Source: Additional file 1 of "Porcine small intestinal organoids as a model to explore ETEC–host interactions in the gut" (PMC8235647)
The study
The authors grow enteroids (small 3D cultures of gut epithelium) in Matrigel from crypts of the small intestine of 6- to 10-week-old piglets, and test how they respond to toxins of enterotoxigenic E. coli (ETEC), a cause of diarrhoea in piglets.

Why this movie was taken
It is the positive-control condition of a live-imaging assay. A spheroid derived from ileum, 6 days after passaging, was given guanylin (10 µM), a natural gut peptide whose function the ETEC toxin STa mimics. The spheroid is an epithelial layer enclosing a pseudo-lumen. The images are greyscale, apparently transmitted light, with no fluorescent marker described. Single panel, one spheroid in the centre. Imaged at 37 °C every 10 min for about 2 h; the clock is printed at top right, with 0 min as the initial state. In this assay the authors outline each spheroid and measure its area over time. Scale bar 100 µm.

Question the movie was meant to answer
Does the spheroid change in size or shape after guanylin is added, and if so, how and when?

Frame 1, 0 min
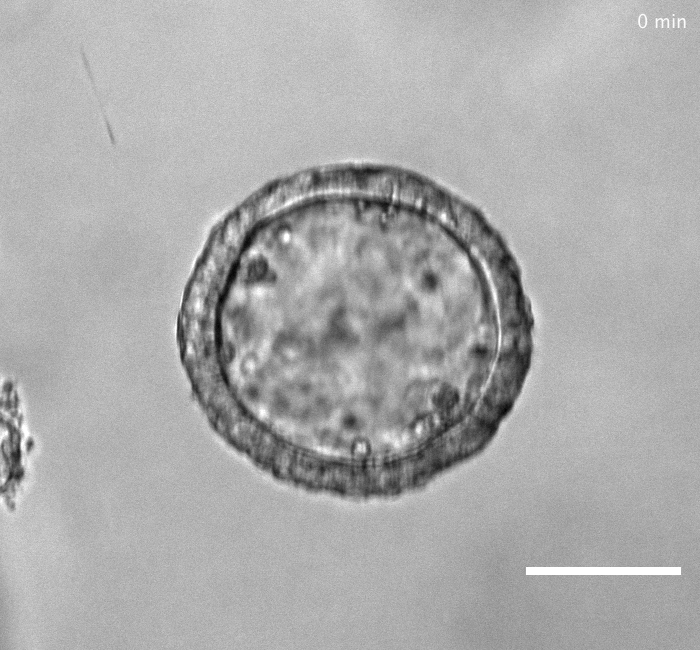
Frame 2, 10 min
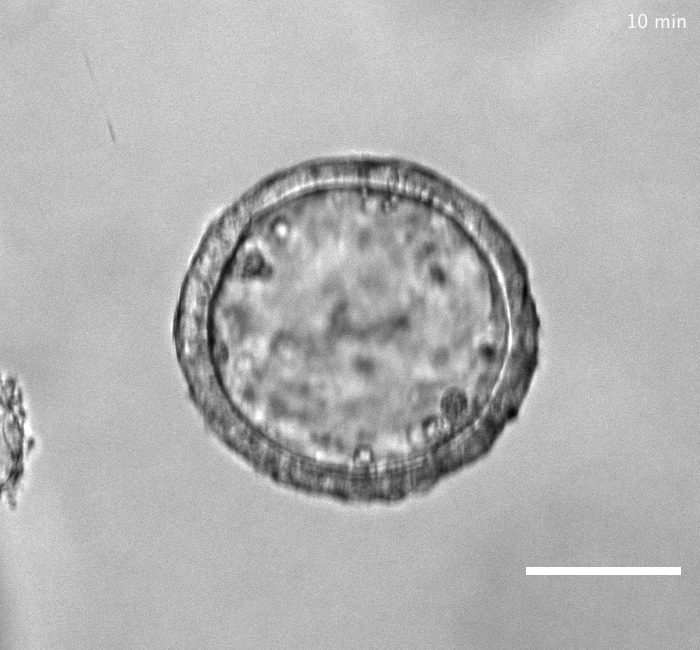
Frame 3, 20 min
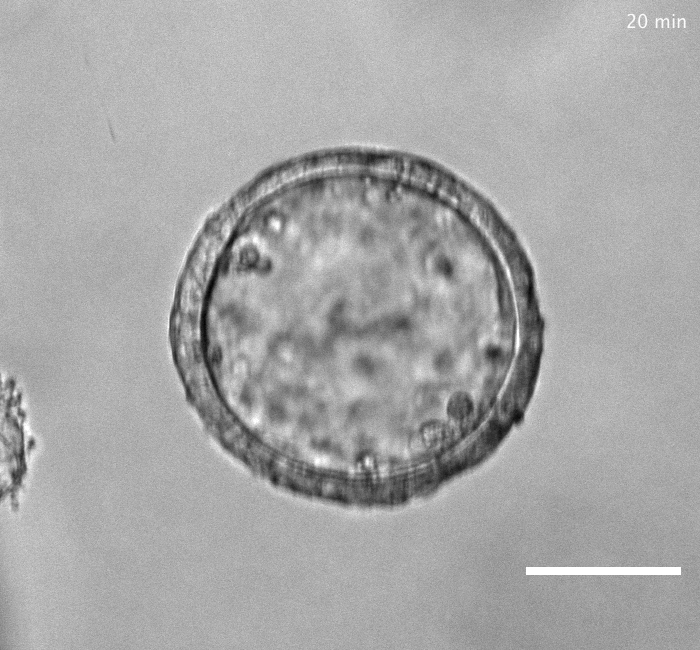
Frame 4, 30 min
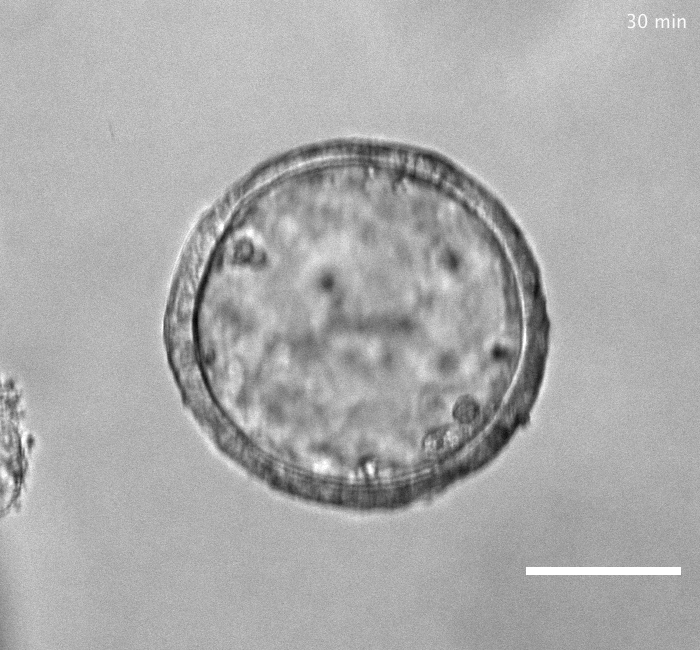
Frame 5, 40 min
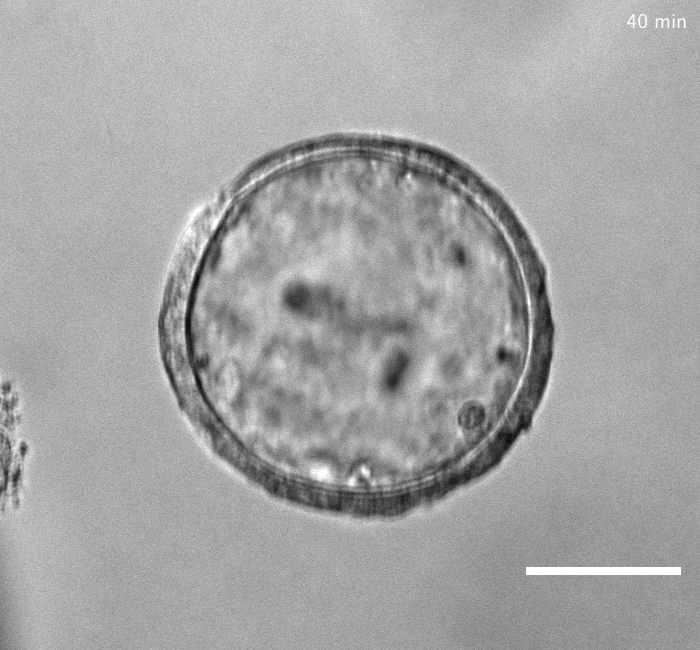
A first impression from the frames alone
The law of inflation lies between a fixed cell pump and an area-proportional pump, with no slowing. From my diameter readings, outlined area grows almost linearly for 110 min. Mean diameter rises by about 7 µm per 10 min early and about 6.4 µm late. A fixed population of cells pumping at constant rate would make volume linear, so the diameter steps should shrink by roughly 40% over this range; they shrink much less. If flux per basal area stayed constant, diameter would be exactly linear. The data fall between these, nearer the area law, so output per cell seems to rise as each cell is stretched wider. I infer either slow recruitment of active CFTR and basolateral ion uptake by cGMP, or stretch itself exposing transport area or activating channels. The second would be positive feedback between inflation and secretion, which the notes do not separate from rising cGMP.

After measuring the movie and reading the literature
Spheroid filling law unsettled; stretch-boosted pumping not shown
One gut spheroid given guanylin widened almost steadily for 110 minutes, and its estimated fluid filling rate rose by roughly a fifth to a third while its surface rose more, but a single flat view of one spheroid cannot show whether stretched cells pump harder.

What could not be tested comes first. There is one ileal spheroid in one plane, with no z-stack, inhibitor, cGMP sensor or untreated movie, and the only other movie does not repeat the curve (0 of 1). No cause can be assigned.

An ileal pig spheroid given guanylin swells as a thinning shell of cells around growing fluid. The first reader saw near-steady widening and argued that each cell pumps more as it is stretched.

The outline readings are right. Over 11 intervals the outer diameter goes from 222 to 297 µm in steps of about 7 then 6.5 µm, and a second segmentation agrees. Fitted to the outline, volume gain scales as diameter to the power 1.5-1.75: between a fixed pump (0) and an area pump (2), nearer the second.

The outline also encloses the cells. The lumen's bright edge widens fast at first and then slows, 14 to 7 µm per step. Its exponent depends on the window: 0.75 over the whole run, 0.25 to 80 min, 1.25 after 20 min. Subtracting a constant wall from the outer volume gives 1.0-1.25, and another edge definition gives 0.75 over 0-100 min and 1.5 over 20-100. The fixed pump beats the area law over the full direct trace, but the area law wins after 20 min and in the wall-subtracted estimate; an exponent of 1 usually beats both. So 'between' survives in this spheroid, and 'nearer the area law' does not survive for the fluid.

Volume rate rises 1.2-1.3-fold while apical area rises 1.4-1.5-fold, so flux per area falls. The rise assumes a sphere: with no height growth it would be 1.06, with half growth 1.21. Roughly constant wall volume disfavours the first and permits the second.

The duodenal spheroid speeds up, slows, then collapses. After about 80 min in guanylin it refills at 0.82, 0.84 and 0.55 nL per 10 min, no faster than at the start. This speaks weakly against slowly building signalling, and its slowing before collapse weakly against stretch feedback; a leak could explain either.

The paper shows this spheroid in Fig 2A and mean area in 2B,C, and notes the thinning. Its ileal mean is concave and reaches about 320%, against 75-79% here, so the steady curve is not the group's. Human organoids already show linear early swelling and later divergence. In the fish ear pressure inhibits influx, the opposite sign.

Verdict: outline confirmed, fluid law unsettled, stretch mechanism untested.

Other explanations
1. Slow recruitment of transport by cGMP, about 0.15. For: volume rate 1.2-1.3x late; the duodenal spheroid speeds up over its first 20 min (9.0 then 13.4 µm). Against: ileal outline at full rate in the first interval; after collapse and about 80 min of guanylin the duodenal spheroid refills at 0.82, 0.84, 0.55 nL/10 min, not faster than 0.78, 1.27, 1.31 at the start; 1 spheroid, and a leak could hide a rise. Untested.
2. Stretch exposing area or activating channels, about 0.15. For: area law beats fixed pump after 20 min; outer p 1.5-1.75. Against: flux per apical area falls; the duodenal spheroid slows to 3.7 µm at its largest size (leak possible). Untested.
3. Height growing less than width with a strictly fixed pump, about 0.1. For: rate ratio drops to 1.06 with no height growth. Against: wall volume. Untested without z.
4. Artefact in the outer curve: rejected, two segmentations agree.

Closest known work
Nearest, opened: PMC5101536. Human intestinal organoids given forskolin show a linear response in cross-section to 30 min, then heterogeneous plateau or collapse; it warns that volume is estimated from cross-section and that leaks occur. Same kind of behaviour; differs in species and agonist. Left as new: only a longer near-linear outline in one pig spheroid and a lumen/wall split with an exponent near 1, not a mechanism.
PMC8235647 (opened): same spheroid and mean area curves; no lumen or volume law.
PMC6773445 (opened): zebrafish ear; separates vesicle, lumen and tissue, defines flux per lumen area, finds pressure inhibits influx, opposite in sign to the proposed feedback.
PMC10937908 (opened): organoid lumen area as CFTR readout; no flux scaling in passages read.
PMC11999871 (opened): organoid inflation with tension feedback; no secretion feedback in passages read.
PMC9050750 (abstract only): kidney cell pumps lose flux as pressure rises.
Searches for stretch-activated secretion gave no direct match; absence there is weak evidence.

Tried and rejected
My draft said lumen filling was close to constant; on rechecking, that rests on 0-80 min including the first two steep frames. After 20 min and with wall subtraction the area law beats the fixed pump, so I withdrew it. First outer tracing leaked into background. First lumen fit returned nothing. The 110-min lumen trace snapped to the outer edge, was redone; the alternative-edge test reused the stale trace at 110 min (297.1 µm), so that result is discarded and repeated on 0-100 min. Duodenal lumen traces were poor and unused. A 20% starting vertical elongation that relaxes would cut the outer end/start rate ratio from 1.59 to 1.13; it would enlarge the initial wall excess, so it is disfavoured, not excluded. Burst as natural experiment: inconclusive because of leak and irregular shape.

